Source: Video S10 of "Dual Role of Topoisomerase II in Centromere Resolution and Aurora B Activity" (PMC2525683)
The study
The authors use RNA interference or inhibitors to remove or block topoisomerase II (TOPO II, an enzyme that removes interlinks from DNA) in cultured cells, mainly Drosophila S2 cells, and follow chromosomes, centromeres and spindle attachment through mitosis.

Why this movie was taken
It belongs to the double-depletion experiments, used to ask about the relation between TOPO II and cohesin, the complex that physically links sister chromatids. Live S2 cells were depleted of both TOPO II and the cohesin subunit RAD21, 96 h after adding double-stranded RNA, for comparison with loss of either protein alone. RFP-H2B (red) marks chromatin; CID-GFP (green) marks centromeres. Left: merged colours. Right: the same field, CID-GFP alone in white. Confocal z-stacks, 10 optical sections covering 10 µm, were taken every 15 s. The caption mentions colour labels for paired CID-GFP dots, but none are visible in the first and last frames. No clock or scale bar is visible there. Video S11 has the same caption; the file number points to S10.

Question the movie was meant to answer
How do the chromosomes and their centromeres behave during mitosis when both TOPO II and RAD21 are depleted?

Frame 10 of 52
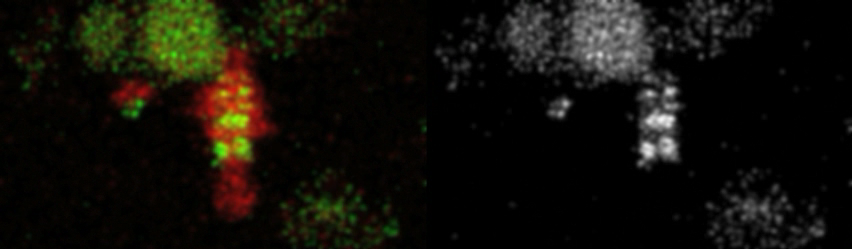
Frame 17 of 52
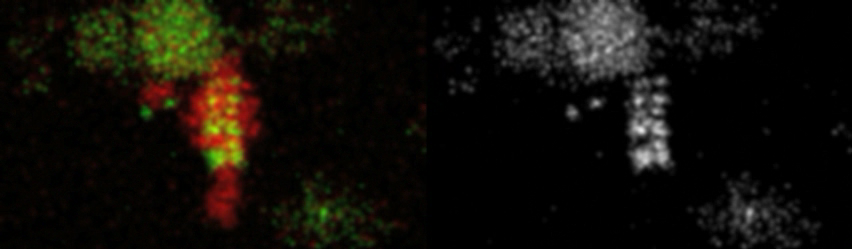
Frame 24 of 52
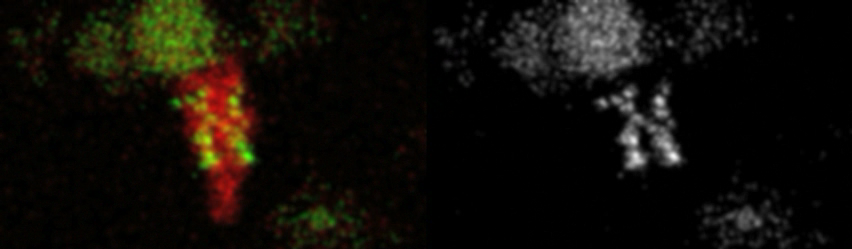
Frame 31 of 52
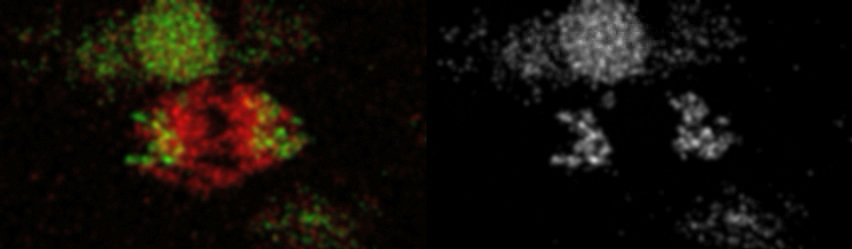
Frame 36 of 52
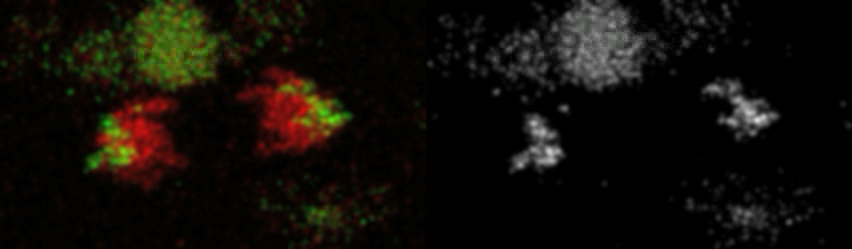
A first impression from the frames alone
A chromatin mass near one chromosome's share carries two CID bodies, each sometimes doubled, that go to opposite poles. Seen: one small chromatin mass with a single CID cluster resolves into two spots along the probable spindle axis. Each spot is at times elongated or double. One ends in the far group and the other in the near group. The study's annotation reads each spot as a nondisjoined sister pair. That implies two chromosomes, yet the notes put the mass at about 7-8% of the H2B signal, near one chromosome. Inference: the two facts conflict. Besides two sister pairs or two simple sisters, a third reading is one sister centromere at each pole whose CID chromatin has split into subdomains, because TOPO II loss (perhaps with RAD21 loss) loosens the centromere or because it is pulled merotelically. In that case doublets would not report nondisjunction. Noise can also double a spot.

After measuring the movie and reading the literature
Stray chromosome's centromere pair probably splits to opposite poles
In one filmed cell, one chromosome lying off the metaphase plate carries two centromere signals that probably go to opposite poles, and the amount of signal fits one ordinary two-sister chromosome better than the two stuck-together pairs the authors marked or a broken-up centromere.

A late chromosome can be weighed before it joins the crowd. In this one S2 cell, depleted of TOPO II and RAD21, one small chromatin mass lies off the plate with a CID cluster that becomes two bodies at frames 10-12. The far body, always isolated, goes to the left pole. The near body passes through two or three other centromeres at frames 22-26; its steady motion links it to a body that goes right. That link is probable, not proven.

The authors show this cell. Video S11 is the same recording with labels, and Fig 5C follows the near body. They mark each body as a sister pair, hence 'two pairs of chromosomes'.

Weighing suggests otherwise. The mass holds 9.0% of H2B and 9.4% of CID, 7-10% under all thresholds and crops. Each daughter holds 12-15 times the far body's CID, 24-30 in all. S2 cells are roughly 2X;4A, about 14 chromosomes, so 28 body-equivalents are expected if a body is one sister centromere and 14 if it is a pair (inference). The bodies' spacing is also near sister spacing and widens with the plate.

Some measurements point the other way. The spacing is somewhat wider than the plate's, the CID share is above 7%, and segmented daughter bodies are fewer and often brighter than the far body, which crowding or true pairs could both give. Control S1 is too saturated to calibrate one centromere. The authors used z-sections that we lack.

Doublets are the weak part of the first reading. The far body shows its own second maximum in 2 of 20 frames and the near body none. Bodies are elongated, so hidden structure is possible, but nothing demands a split centromere. Without microtubules, merotely is untested.

I favour an ordinary late chromosome whose sisters bi-orient and separate (0.70). A track swap would mean both sisters go left, true nondisjunction (0.14). Two conjoined chromosomes, given Fig S1's diplochromosomes, get 0.11, split centromeres 0.05. No independent repeat was found in 5 movies; Figs S4 and S5 add no comparable case.

The first reader was right that mass and annotation conflict, but split centromeres are not shown. The point is modest: 1 published example may not demonstrate nondisjunction. The study's other evidence, syntelic attachment and FISH, is untouched. Raw z-stacks would settle it.

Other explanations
1) Track swap with the top-left plate body: both outlier bodies go left, true nondisjunction of one chromosome. For: bodies merge at frames 22-26 and one lags left. Against: smooth motion through the merge; S11 and Fig 5C also send it right. About 0.14.
2) Authors' reading: two chromosomes, each body a nondisjoined sister pair. For: section-by-section labels, elongated bodies, brighter bodies in the daughters, diplochromosomes after TOPO II loss (Fig S1). Against: H2B and CID about half of what two average or large chromosomes need; 24-30 rather than about 14 body-equivalents; single peaks in nearly all frames. Unusually small chromosomes or weak CID remain possible. About 0.11.
3) Each sister centromere split into CID subdomains. For: elongated bodies, two-peak profile at frames 10-11. Against: not lasting; no microtubule label; noise plus deconvolution suffices. About 0.05.
4) Whole event an artefact: excluded by persistence over 20 frames in both channels.

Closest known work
Nearest: PMC2525683 (source, opened by passages): same cell and same tracks; reads each body as a sister pair. Left as new: only the mass comparison and the one-chromosome alternative. 
PMC2730017 (opened by passages): condensin-depleted human cells with stretched centromeres and merotelic or syntelic attachment; different protein and species. 
PMC2826376 (opened by passages): S2 cells about 2X;4A, used for the mass argument. 
PMC1820851, PMC4207608, PMC1931489: abstracts in search only (centromere cohesion after human RAD21 loss; Top2 in fly female meiosis; fission yeast merotely).

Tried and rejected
Lasting doublets: 2 of 20 far-body frames only. S11 as a repeat: same cell. Whole-cell H2B from thresholded components: neighbour nucleus merges with the plate, so crops and threshold sweeps were used. Counting single bodies in the daughters: unstable with smoothing (5-13 per daughter), so only summed CID was used. Single-centromere calibration in control S1: 23-24% of CID pixels saturated, not usable. Daughters after about frame 37: left one merges with the neighbour. µm scale: none available.

